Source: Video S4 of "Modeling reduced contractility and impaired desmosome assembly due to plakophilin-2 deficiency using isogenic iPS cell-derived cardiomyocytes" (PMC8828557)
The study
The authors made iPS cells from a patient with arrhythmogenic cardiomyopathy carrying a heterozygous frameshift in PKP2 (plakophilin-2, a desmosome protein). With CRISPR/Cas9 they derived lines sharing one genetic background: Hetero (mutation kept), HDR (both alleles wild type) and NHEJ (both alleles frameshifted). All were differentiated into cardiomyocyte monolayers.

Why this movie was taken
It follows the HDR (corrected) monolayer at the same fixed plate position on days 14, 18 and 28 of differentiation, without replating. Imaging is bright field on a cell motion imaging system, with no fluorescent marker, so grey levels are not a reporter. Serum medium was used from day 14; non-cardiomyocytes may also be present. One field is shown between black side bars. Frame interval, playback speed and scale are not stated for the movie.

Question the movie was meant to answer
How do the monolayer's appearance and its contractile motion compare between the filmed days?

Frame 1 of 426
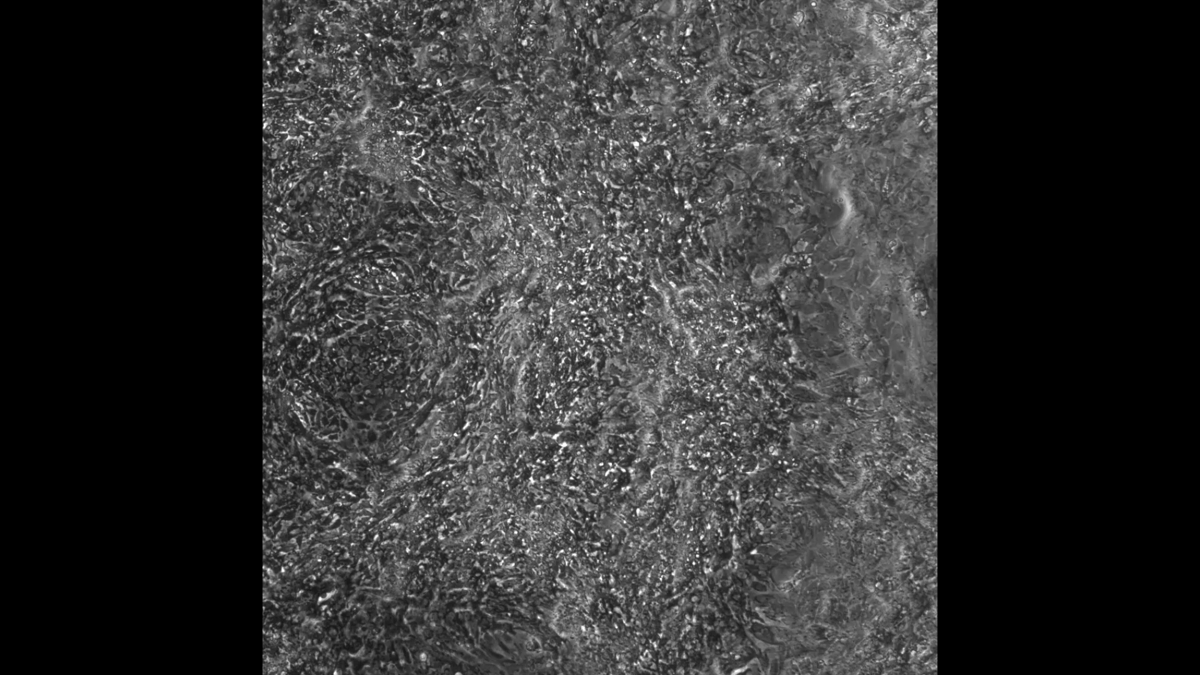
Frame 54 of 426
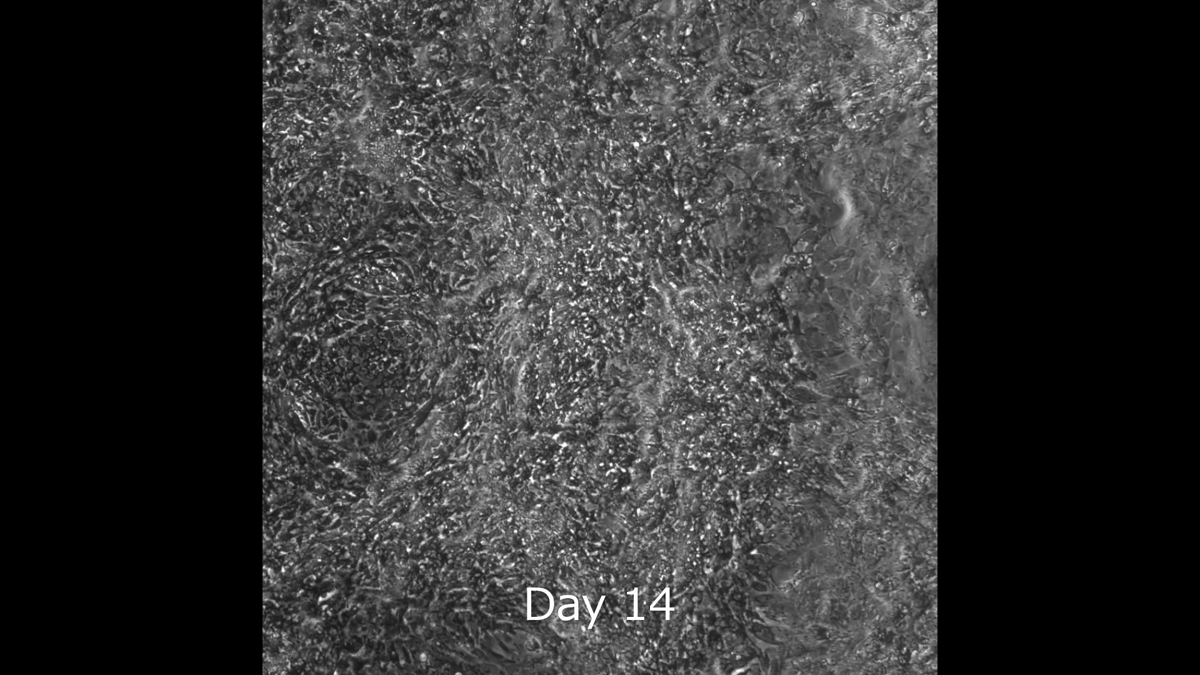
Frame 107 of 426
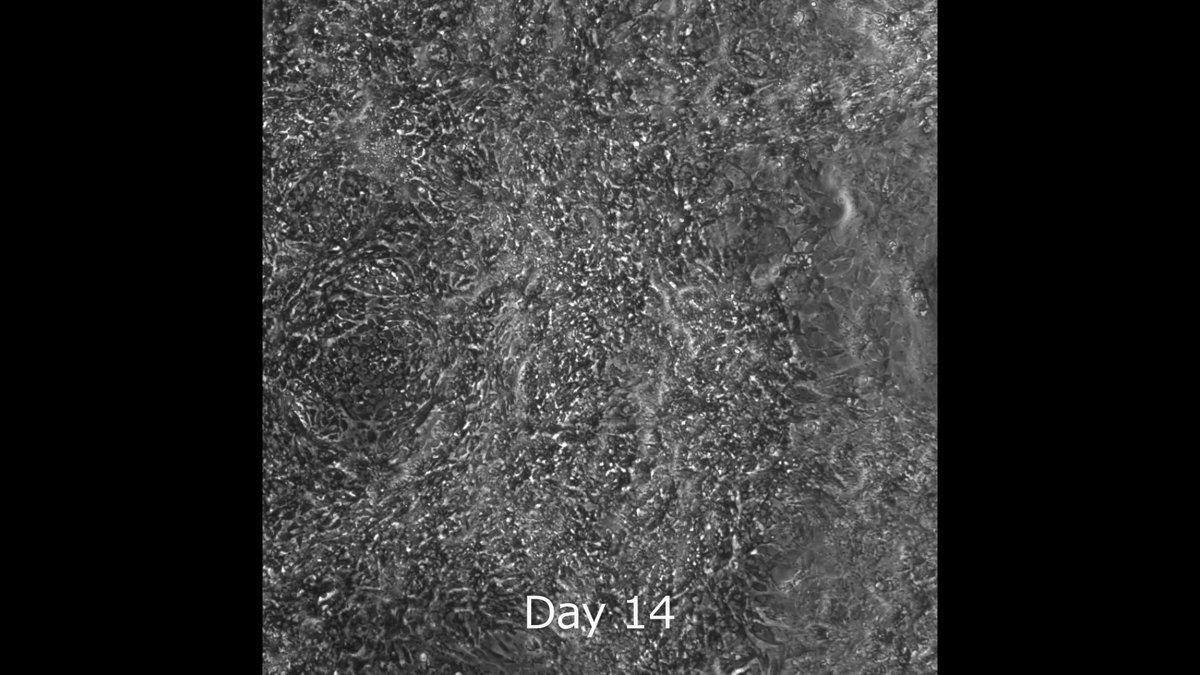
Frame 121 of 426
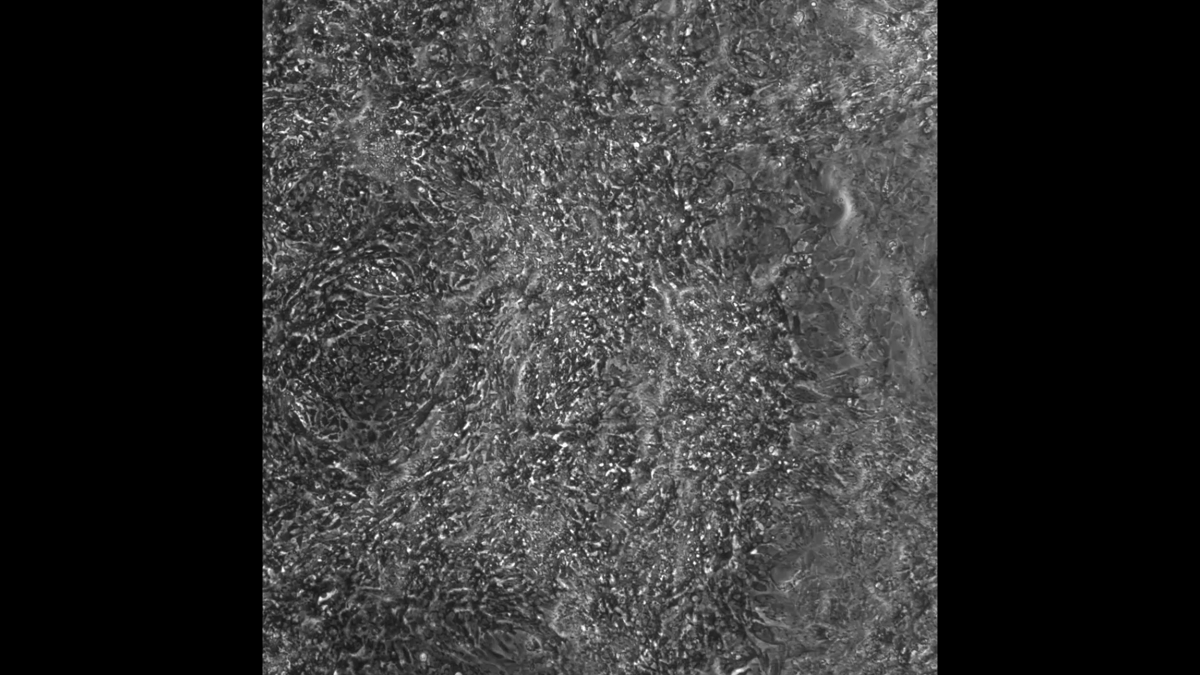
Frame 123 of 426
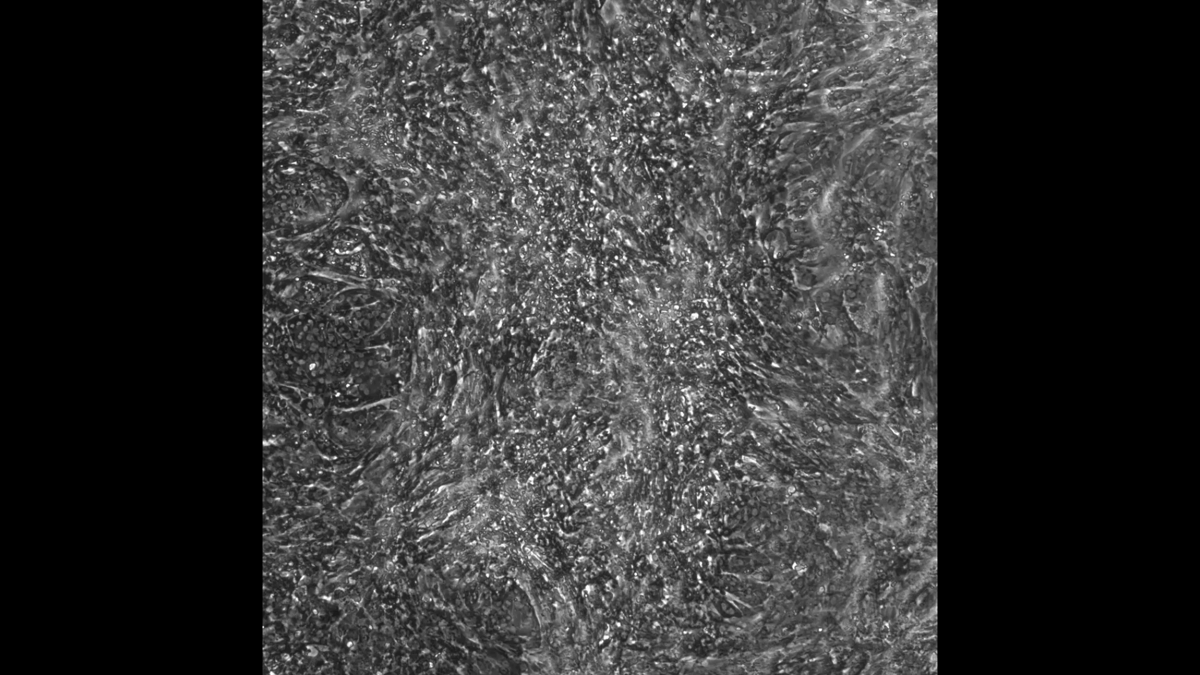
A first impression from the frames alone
Cells around the quiet domain appear to change from encircling it to running into it. Frames: on day 14 elongated cells curve around the nearly motionless circular patch. On day 18 the same flank holds rounded outlines crossed by taut strands. By day 28 parallel strands fan from this still dark flank into the pale ridge bordering the granular centre. The prevailing alignment around one quiet domain thus seems to turn from tangential to more radial. Established knowledge: cells and matrix tend to align with sustained tension, and cyclic strain can also reorient cells. Inference: the domain may have changed from an obstacle that cells wrap around into an anchor that the beating centre pulls against. Cells cannot be traced across the gaps, so replacement by migrating stromal cells is equally possible.

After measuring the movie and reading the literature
Cells still encircle the quiet heart-cell patch
In this corrected heart-cell sheet the tissue around one nearly motionless patch stays wrapped around it from day 14 to day 28, so the proposed turn from encircling the patch to running into it is not there; some strands inside the patch do come to point at its edge, but they are no better ordered than average tissue.

The first reader proposed that cells in a corrected (HDR) cardiomyocyte sheet first wrap around a quiet patch and later run into it, so an obstacle becomes an anchor. The deciding test, the angle of cells to the border, came out against this. It concerns one patch in one field.

Outside the patch the tissue is tangential in 11 of 12 sectors on day 14 and in 12 of 12 on days 18 and 28. Ring order goes from about -0.11 to -0.22, away from radial, and hardly varies between frames across the beat or between three filter scales. That strengthening is only suggestive, since about 9% of random centres change as much. Following the real edge of the quiet zone gives the same sign outside it. The measure does find a fan where one is visible: +0.17 around the dense pole of the NHEJ movie.

The second test, whether it is the same place, was passed. The patch hardly moves on any day (0.06-0.08 px against 0.7-2.0 px in the beating centre), and orientation fields correlate between days well above shifted controls. Figure 2B shows the same field and identifies the line as HDR.

Two things favour the reader. Inside the patch, strands become horizontal and so point at the eastern edge. But their coherence is at the median of equal boxes on every day, and against the whole contour the interior is tangential. And at the top of the pale ridge cells do run into it, though nearly so on day 14 already; the next segment leans that way weakly, the two beside the patch turn away. Joining these strands by eye to the outer tissue probably produced the impression. Alignment also rose over this field by about 40%.

Neither of two comparable patches, one in Hetero and one in NHEJ, turns radial; the wrap close to them fades.

What is seen is orientation and motion. What is untested is cause: tension, anchoring and cell identity. Serum promoted non-cardiomyocytes in these cultures, and Figure S3C shows a wider, lower spread of troponin T in HDR on day 28, but neither identifies the strand cells here.

The nearest paper opened, PMC8478414, already describes a circumferential-to-radial turn in confined fibroblasts; PMC9771596 covers fibroblast-guided alignment under strain. Nothing new is established. Daily imaging with troponin T and vimentin over many patches would settle whether crossed alignment at a patch edge is real.

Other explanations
(a) The patch becomes an anchor and bordering cells turn radial: about 5%. For: interior strands, top ridge segment. Against: 12 of 12 outside sectors tangential on day 28; the top ridge segment was near the normal on day 14. Interior motion is 0.02-0.08 px rms, so no beat-linked stretch was resolved; static tension is untested and would need force measurement or cutting.
(b) Replacement or overgrowth by strand cells at the same site, interior only, compatible with the best explanation: about 40%. For: serum-promoted non-cardiomyocytes, changed texture. Against: no marker and no frames between days, so it cannot be tested here.
(c) Different places compared: about 5%. Against: fields correlate between days and quiet zones overlap.
(d) Focus change raises coherence: about 15%. Three filter scales agree, which argues against but does not exclude it; it would not set the sign of S.

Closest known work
PMC8478414 (opened), nearest: rat embryonic fibroblasts on printed discs go from circumferential (24 h) to radial (48 h) at the boundary, needing contractility and cell adhesion; 3T3 cells stay circumferential. Same: exactly the type of turn proposed. Differs: cells within a disc, not tissue round a quiet patch, and our tissue does not turn.
PMC9771596 (opened): cardiac fibroblasts orient across cyclic strain and guide iPSC cardiomyocytes. Same: strain and fibroblasts set alignment. Differs: imposed uniaxial strain, no patch or border.
Search results only, not opened: PMC8496154, PMC12141862, PMC10932571, PMC11459176: fibroblast matrix alignment, co-culture mechanics, PKP2 and tissue geometry, nematic order in monolayers.
Left as new: nothing established.

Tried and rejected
Two heavy runs gave no output and were rebuilt lighter. The caption gives false motion and was masked or avoided. Contour geometry alone was not trusted: at 0.3 px it merges adjacent quiet tissue and weakens the effect, so rings with many centres, sectors and boxes were added. My first version treated the interior strands as a positive finding; the box null puts them at the field median, so that was downgraded. Displacement axes are too small (0.02-0.5 px rms) to support a strain-direction argument. The dark step at lower left is a curved tissue edge at full size.

